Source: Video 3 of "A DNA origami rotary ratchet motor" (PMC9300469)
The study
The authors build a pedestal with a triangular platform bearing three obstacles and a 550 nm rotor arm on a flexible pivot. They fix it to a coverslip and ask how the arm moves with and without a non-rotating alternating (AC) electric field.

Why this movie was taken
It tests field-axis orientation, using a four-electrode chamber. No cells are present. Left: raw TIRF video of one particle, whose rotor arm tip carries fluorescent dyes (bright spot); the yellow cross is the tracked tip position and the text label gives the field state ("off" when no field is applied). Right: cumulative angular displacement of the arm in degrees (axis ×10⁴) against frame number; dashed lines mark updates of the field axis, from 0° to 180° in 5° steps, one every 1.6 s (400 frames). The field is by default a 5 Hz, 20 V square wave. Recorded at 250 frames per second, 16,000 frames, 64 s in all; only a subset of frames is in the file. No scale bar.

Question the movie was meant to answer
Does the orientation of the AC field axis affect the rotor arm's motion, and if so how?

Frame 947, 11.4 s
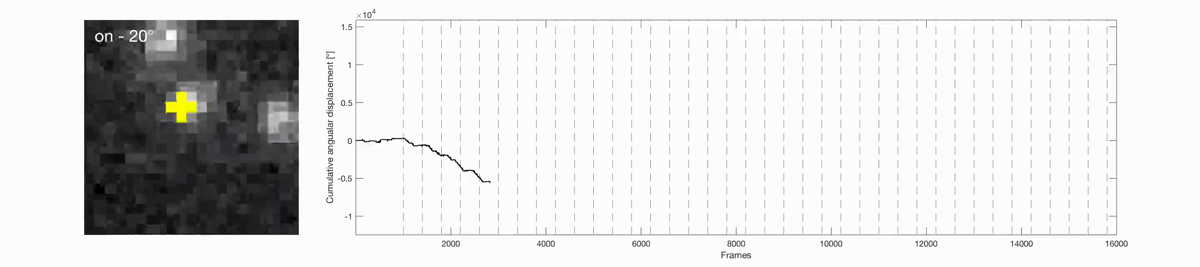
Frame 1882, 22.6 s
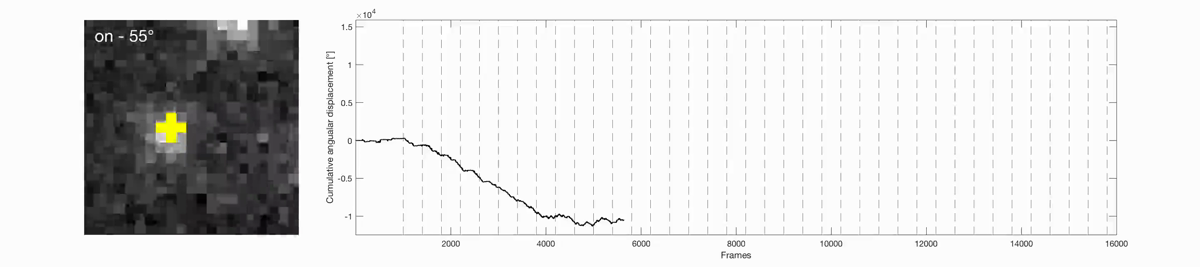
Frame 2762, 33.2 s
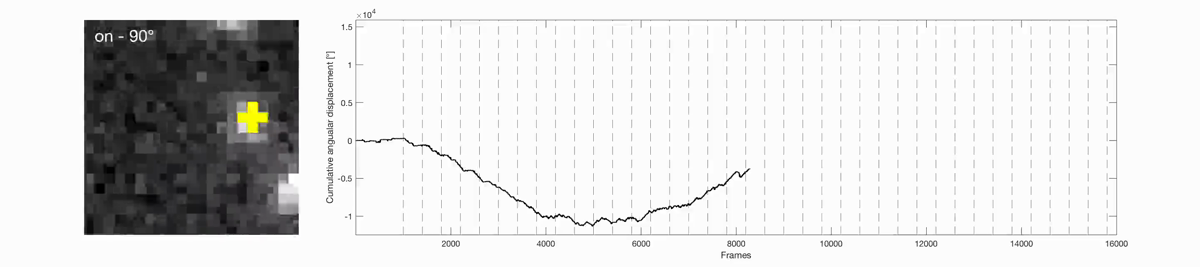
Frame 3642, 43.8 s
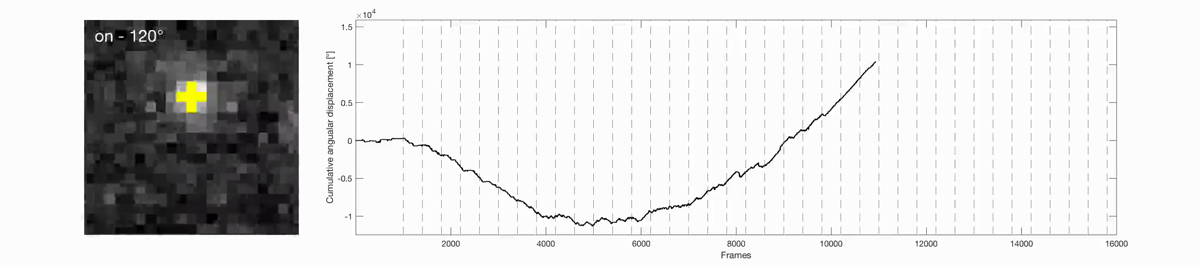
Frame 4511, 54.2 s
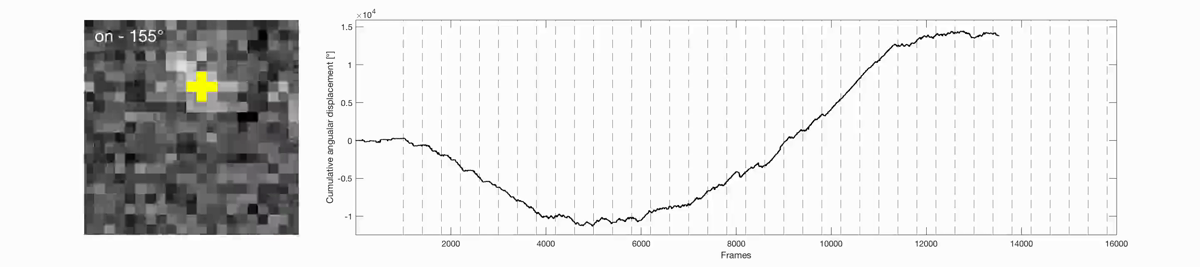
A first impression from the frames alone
Turning a directionless AC axis one way reverses the rotor twice, with balanced axes near 50° and 148°. The trace falls from 0° to about 35°, wanders at 40–55°, climbs through about 60–125°, flattens near 130–150° and falls again toward 180°. The axis steps in one direction through half a turn, while the arm makes tens of net turns each way, so the arm is not dragged by the axis. Return of the original direction at 180°, the same axis as 0°, argues against gradual change in the rotor. One negative and one positive lobe per 180° is what two opposite wells would give. Three equivalent barriers 120° apart would repeat the bias every 60°, so the triangular design does not show up as a simple threefold response.

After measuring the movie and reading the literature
Field-axis angle sets nanorotor direction, as already published
Turning the axis of a back-and-forth electric field through half a circle made a DNA rotor run one way, then the other, then the first way again (2 of 2 sweep movies), which is the effect the source paper made this movie to show, plots and explains.

First, what could not be tested: no movie repeats, reverses or randomises the axis sweep, and none alters the rotor's energy landscape. The link between axis and direction is therefore seen; the mechanism is inferred.

The arm of this DNA rotor is pushed back and forth by a field that has an axis but no sense of rotation. Stepping that axis through half a circle makes the arm run about 32 turns one way, 71 the other and 21 in the first sense again. This holds in 2 of 2 sweep movies, and by eye in 11 of 12 further published traces, the twelfth showing one clear reversal. With a fixed axis, 0 of 2 movies show a sustained reversal. Speed per step follows a two-lobed curve (R2 0.86) with balanced axes near 51 and 149 degrees, each uncertain by about 5 degrees.

I checked this without the authors' plot. Folding raw tip positions on the 200 ms field period shows the tip winding in step with the field in one sense at 0-35 degrees, the opposite at 95-125 and the first again at 155-180; all six intervals over the two movies exclude zero. Drag by the axis is excluded. Slow change is unlikely as the cause but probably adds to it: smooth curves in time already explain 70-80% of the variation, Video 4 recovers only 56% of its first speed, and Video 2 slows and stalls at fixed axis.

The interpretation is partly right. Three equivalent barriers alone would repeat the bias every 60 degrees, and that is not what dominates. But two lobes do not imply two opposite wells. A square-wave field along an axis and along that axis plus 180 degrees is the same drive half a period later, so the repeat comes from the drive. In a simple simulation one well, two opposite wells or two at 120 degrees all give it, six equal wells do not, and evenly spaced unequal triples give no clear winner. This motor does dwell at two nearly opposite places with the field off, but on 33 positions; Video 4 dwells mainly at one and has the same curve.

None of this is new. The source paper prints this trace as Fig. 3c, pools 75 motors in Fig. 3d, states sinusoidal dependence with stalling and reversal, and models it with two minima while reporting six, two dominant. A 2024 paper fits sin 2-alpha for a related rotor. The leftover, unequal spacing of balanced axes, appears in 1 of 2 motors and shrinks with a fuller fit. I score it low.

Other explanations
1. Arm dragged by the axis: <1%. Axis 0.5 turn one way; arm 32, 71, 21 turns in alternating sense.
2. Slow change of rotor or chamber with time instead of axis: about 2%. For: one sweep direction only; a quadratic in time reaches R2 0.70 and a cubic 0.75 here (0.76 and 0.80 in Video 4); Video 4 recovers only 56% of its first speed; Video 2 slows and stalls at fixed axis. Against: two-lobe fits 0.86 and 0.89; 0 of 2 fixed-axis movies reverse; the two sweep movies have opposite sign. A modest loss of amplitude with time is likely on top of the axis effect.
3. Tracking or unwrapping artefact: about 1%. Against: raw tip winding reverses too. Could affect speeds in the last steps.
4. Exactly two opposite wells, as the first reader infers: compatible, not required; the paper reports six minima with two dominant.
5. True handedness offset in this rotor: see novel case.

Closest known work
PMC9300469 (opened): the source; same movie, result and mechanism. Nothing is left as new in the main finding.
PMC11066961 (opened passages), 2024: DNA rotor with two intrinsic minima about 180 deg apart; speed proportional to sin 2(alpha), maximal at 45 deg, no bias at alpha=0. Same law; differs in comparing many randomly oriented rotors rather than sweeping the axis on one, and in having no designed obstacles.
Other search hits were seen only as abstracts.

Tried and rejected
Drag by the axis; slow-change polynomials; tracker artefact; 90- and 60-deg-period terms alone (R2 0.015, 0.016). The 60-deg-period term as a trace of the triangle: amplitude about 200 deg/s, p=0.02 here and 0.07 in Video 4, uncorrected, so not claimed. Counting wells from the curve. Matching balanced axes to dwell axes: camera convention for the field label unknown, so not claimed.

